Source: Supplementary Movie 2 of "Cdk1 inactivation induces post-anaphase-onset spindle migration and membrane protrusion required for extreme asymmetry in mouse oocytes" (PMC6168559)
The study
The authors film live mouse oocytes, removed from their follicles and cultured, through the first meiotic division, which produces a large oocyte and a small polar body. They study how the spindle, chromosomes and oocyte surface behave around anaphase, and how cell-cycle regulators and actin bear on this.

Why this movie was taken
Most spindles in the study were labelled with the dye SiR-Tubulin; this oocyte carries a different microtubule marker, to check the measurements. No inhibitor is mentioned for it. It expresses MAP7-GFP (green, spindle microtubules) and H2B-RFP (red, chromosomes), from injected RNA. It is a single panel: fluorescence, as a maximum projection of a confocal stack (about 50 µm deep, 3.5 µm steps), merged with brightfield showing the whole oocyte. Frames are 5 min apart; the clock (hh:mm) is relative to anaphase-onset and runs from -00:30 to 00:45. No scale bar is visible in the frames supplied.

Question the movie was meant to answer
With this microtubule marker, how do the spindle's shape and position, the chromosomes and the oocyte outline change, if at all, around anaphase, and when?

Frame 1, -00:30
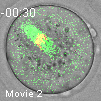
This mouse oocyte is in late meiosis I, with its bivalents held on a spindle that already lies off-centre but has not yet divided them. MAP7-GFP binds the microtubules and shows a long barrel lying almost along a radius, its inner end near the oocyte's middle and its outer pole a short way beneath the cortex, about a tenth of the oocyte's diameter. H2B-RFP marks the chromosomes, gathered mostly around the mid-spindle with some signal trailing along one flank toward the inner pole, so they have not separated into two sets.

In mouse oocytes generally, the spindle assembles near the centre without centrosomes, and an actin network carries it to the cortex before anaphase (PMC7341875). APC/C then drives destruction of securin and cyclin B1: separase frees homologous chromosomes while Cdk1 activity falls. Off-centre division keeps most cytoplasm in the egg and discards one chromosome set in a small polar body.

The cortex is still smoothly round, with no bulge or furrow, so the surface shows no sign of division. What remains open is whether the spindle closes the remaining gap before anaphase or during it, and whether its shape changes then. The projection flattens depth, so a tilted spindle could look shorter, or its gap to the cortex different, than it really is.

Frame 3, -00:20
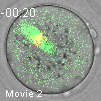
The oocyte is still before anaphase, and its spindle is at most creeping outward. The H2B-RFP-marked chromosomes sit slightly nearer the cortex than ten minutes ago, and the inner end of the MAP7-GFP-marked spindle has retreated a little from the oocyte's middle. The shift is only a few percent of the oocyte's diameter and close to the measurement noise, so it is tentative. It would fit slow, actin-dependent migration, although a tilt in depth could mimic part of it.

The spindle remains a long barrel of about the same length, and its outer pole still stops short of the cortex. The chromosomes stay in one irregular group near mid-spindle, so homologues have not visibly parted. The signal trailing along one flank has largely gone, perhaps because those bivalents drew in toward the equator. APC/C is probably already lowering securin and cyclin B1, but these markers do not report that, and the still-round surface shows no cortical response.

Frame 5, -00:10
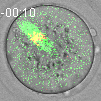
The spindle is still travelling outward before anaphase, and the drift I called tentative now looks real. The chromosomes have moved a further few percent of the oocyte's diameter toward the same patch of cortex, and the outer pole of the MAP7-GFP spindle has advanced with them, leaving only a narrow gap. The inner end has followed less clearly because its edge is diffuse, so slight lengthening or a change of tilt could contribute. The slow, steady approach along the spindle's own axis fits actin-driven migration, as known from other mouse oocytes, though nothing here labels actin.

The spindle remains a broad barrel, and H2B-RFP still marks one ragged group near its middle. Homologues have not visibly separated, so cohesin on their arms probably still holds most bivalents against the pull of the microtubules. The nearby cortex neither bulges nor indents, so the pole's approach has not yet deformed the surface visibly.

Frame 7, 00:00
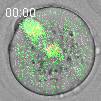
The oocyte has entered anaphase I: H2B-RFP now marks two chromosome sets, a little under 30% of the oocyte's diameter apart. Five minutes earlier there was still one ragged, slightly looser group and a round outline, so the separation fell within a single five-minute step. Such an abrupt, collective split fits separase cleaving arm cohesin as securin runs out, as known from other work.

Both sets sit closer to their poles, while the spindle is about a fifth longer, so shortening of chromosome-to-pole fibres and sliding apart of the poles probably both contribute. The gain is close to the 24% average reported for control oocytes (PMC7341875). MAP7-GFP has thinned between the sets, leaving a weak midzone.

The extra length goes inward. The inner pole moves more than a tenth of the oocyte's diameter deeper, the outer pole hardly advances relative to the rest of the oocyte, and the midpoint between the sets has not moved outward. The outer pole meets the cortex because the surface there has flattened in toward it. A shallow, lopsided bulge lifts over the pole, suggesting local actin remodelling; in another oocyte of this study, labelled for F-actin, the cortex at this site is already enriched at anaphase onset. Whether the surface changed before or after the chromosomes parted is unresolved.

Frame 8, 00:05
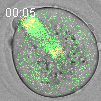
The oocyte is carrying anaphase I through unequally: the outer chromosome set travels to the cortex while the inner set stays near the oocyte's middle. H2B-RFP puts the sets about 43% of an oocyte diameter apart, up from a little under 30%. Because the whole oocyte shifted, I measure against its outline. The outer set accounts for most of the gain, so the midpoint between the sets now moves outward by about 5% of the diameter. That is as far as the undivided chromosomes drifted in the 25 minutes before anaphase, and it fits the brief acceleration of the spindle reported just after anaphase onset in mouse oocytes (PMC7341875).

The spindle lengthened much less than the sets separated, and both now lie close to its ends, so movement toward the poles probably contributed strongly. MAP7-GFP has filled in between them, which fits antiparallel microtubules building a central spindle, particularly behind the outer set. Anaphase sliding or cortical actomyosin flow could bias the spindle outward; neither is labelled.

The oocyte now tapers toward the outer pole, its flanks straighter and the bulge over the pole rounder. This suggests continuing cortical remodelling, but no furrow has yet isolated a polar body.

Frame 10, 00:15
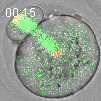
The oocyte is extruding its first polar body. By 00:10 the bulge has grown into a single broad protrusion over the outer pole, and the outer H2B-RFP set lies inside it with the membrane rounding out on both sides. By 00:15 the protrusion is larger and holds that set at its far edge. The spindle keeps moving outward into the protrusion, as the midpoint between the sets gains a further 5 to 6% of the original oocyte diameter since 00:05.

A furrow now crosses the spindle at the protrusion's base, nearly two-fifths of the way from outer to inner set. MAP7-GFP still spans the narrowed neck, so microtubules link both sides and abscission is not evident. RhoA-driven actomyosin contraction probably closes the neck, while the advancing spindle and cortical tension may both help to push out the protrusion; neither force is reported here.

The sets separate further, to about 60% of the original oocyte diameter, more slowly in the second five minutes. Both are now compact bars capping the spindle's ends, so poleward movement looks nearly finished. The inner set stays near the middle of the re-rounding oocyte, preserving the asymmetry.

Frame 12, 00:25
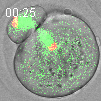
The oocyte is squeezing the neck between polar body and egg, turning its anaphase spindle into two halves. By 00:20 MAP7-GFP has thinned greatly in the neck, while the egg-side half is more compact and more densely labelled. By 00:25 a dark cleft crosses there and no MAP7-GFP is detectable in it. A tightened actomyosin ring has probably bundled the central spindle into a midbody, whose core lacks microtubule signal in mouse oocytes (PMC10654508). This gap does not show that the link is cut: SiR-Tubulin-labelled oocytes in this study keep a continuous bridge at comparable and later times, and abscission in mouse oocytes appears to wait until the meiosis II spindle has formed (PMC10654508).

Separation has ended and partly reversed: the H2B-RFP sets fall from about 60% of the original oocyte diameter to a little over 50%, mostly after 00:20. The egg's set moves toward the neck, no longer holding near the middle, and the furrow now lies almost midway between the sets. The polar-body half also swings, bending the spindle at the neck. Microtubule shortening, cortical flow or turning of the polar body could contribute; tilt in depth could exaggerate the loss.

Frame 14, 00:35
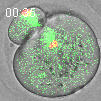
The polar body's half-spindle is pivoting about the neck while the egg's half shortens. The H2B-RFP sets came closest at 00:30, about 40% of the original oocyte diameter apart, then returned to nearly 50%. The polar-body set then looked broad and overlapped MAP7-GFP, as if seen nearly end-on, before reappearing as a bar at another part of its cortex. Much of that dip is therefore tilt through depth, which may also explain part of the earlier "reversal".

The half-spindle tapers to a tip at the neck, probably bundled microtubules held by a midbody. Twisting of the polar body or cortical flow could turn it. MAP7-GFP also jumps in the polar body's cytoplasm at 00:30 and stays denser there than in the egg's cytoplasm, so some may be leaving the half-spindle or coating new cytoplasmic microtubules.

The egg-side half falls from about 22% to 17% of the oocyte's diameter in length, and its end draws back from the cleft and swings out of line with the neck, so its central-spindle microtubules are probably disassembling. Its chromosomes stay a compact bar with no sign of a nucleus; mouse oocytes normally enter meiosis II without interphase. The boundary cleft is clearer, but abscission remains unproven.

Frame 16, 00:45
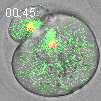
The polar body's half-spindle swings again, while the egg keeps its chromosomes almost still. The MAP7-GFP tip stays at the neck, but by 00:40 the polar-body H2B-RFP set has swept roughly 65 degrees around it toward the opposite side of the polar body. By 00:45 that half looks about half as long, with its chromosomes overlapping the microtubules. End-on tilt, as at 00:30, or microtubule loss could explain this, so the fall in separation to about a third of the oocyte's diameter need not mean the sets are approaching. MAP7-GFP is dense through the polar body's cytoplasm, so some loss from its half-spindle is possible. The nearly fixed tip suggests a midbody-like anchor, with cortical flow or twisting probably driving the swing; abscission remains unproven.

The egg-side half changes little in length, ending about a third shorter than at 00:25, and keeps turning, so its outer end now points well away from the polar body's tip with no visible MAP7-GFP between them. It is probably losing central-spindle microtubules slowly. Its chromosomes round up at the inner end, with no nucleus visible. Microtubules do not yet flank them on both sides, so no bipolar meiosis II spindle is apparent by the movie's end.

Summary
A mouse oocyte divides unequally by carrying a microtubule spindle toward its cortex, separating homologous chromosomes and pinching one set into a polar body. From -00:30 to -00:10, the MAP7-GFP-marked barrel drifted slowly outward with its chromosomes undivided, probably by actin-dependent migration. Anaphase was abrupt: H2B-RFP showed two sets by 00:00, as expected when separase cuts arm cohesin. The spindle lengthened by about a fifth, mainly at its inner end, while the cortex flattened onto its outer pole and began to bulge. Only then, from 00:00 to 00:15, did the spindle itself move outward, by about a tenth of the oocyte's diameter, as the bulge grew into one protrusion with a furrow at its base, probably through actomyosin contraction. By 00:25 the spindle was two halves with no MAP7-GFP visible between them. The polar body's half then swung about the neck, while the egg's half shortened by about a third. No nucleus or bipolar meiosis II spindle was visible by 00:45, and abscission was not shown.

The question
The movie answers this clearly for the main sequence and partly for the timing. Before anaphase, the spindle stayed a barrel in a round oocyte, off-centre and short of the cortex (-00:30, -00:10). By 00:00 the chromosomes had parted, the spindle was longer with a weak midzone, the cortex met its outer pole and the outline had changed. Outward migration with protrusion followed (00:05 to 00:15), then furrowing (00:15) and two half-spindles (00:25). SiR-Tubulin oocytes from the same study agree on lengthening and on protrusion at or soon after onset, and the 24% average lengthening reported for controls is close to that here (PMC7341875). They differ at the neck, where SiR-Tubulin keeps a continuous bridge and MAP7-GFP shows a gap, so this marker may understate the late link. Steps of 5 min cannot order chromosome separation against cortical change, projection makes lengths approximate, and this is one oocyte.

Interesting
The polar body's half-spindle pivots about the neck from 00:25 to 00:45. A midbody-like anchor could hold its tip while cortical flow or rotation of the polar body swings the chromosomes. I am confident of the swing, not of its cause; an untreated SiR-Tubulin oocyte in this study bends the same way. Fine, tilt-corrected 3D imaging with a myosin marker, then local actomyosin inhibition, would test it.

Before anaphase, MAP7-GFP is denser on the spindle's cortical half in every frame. Alpha-tubulin-GFP shows the same bias in mouse oocytes, about 1.27-fold, with more microtubule-organising material at the cortical pole (PMC6063951). Confidence is moderate, because depth and tilt could dim the inner half here. Co-imaging MAP7 with tubulin and Cep192 would test whether MAP7 simply follows microtubule density.

MAP7-GFP roughly doubles in the egg's cytoplasm, flat until -00:10 and rising from about anaphase onset to 00:45; the polar body's cytoplasm becomes denser still from 00:30. Cdk1 phosphorylation removes MAP7 from microtubules in human mitotic cells (PMC5778756), so falling Cdk1 could let it bind cytoplasmic microtubules; release from the spindle or continued expression could also contribute. Confidence is moderate for the rise and low for the cause, since no filaments can be resolved in the speckle. MAP7 lacking its Cdk1 sites, and stable cyclin B1, would test it.

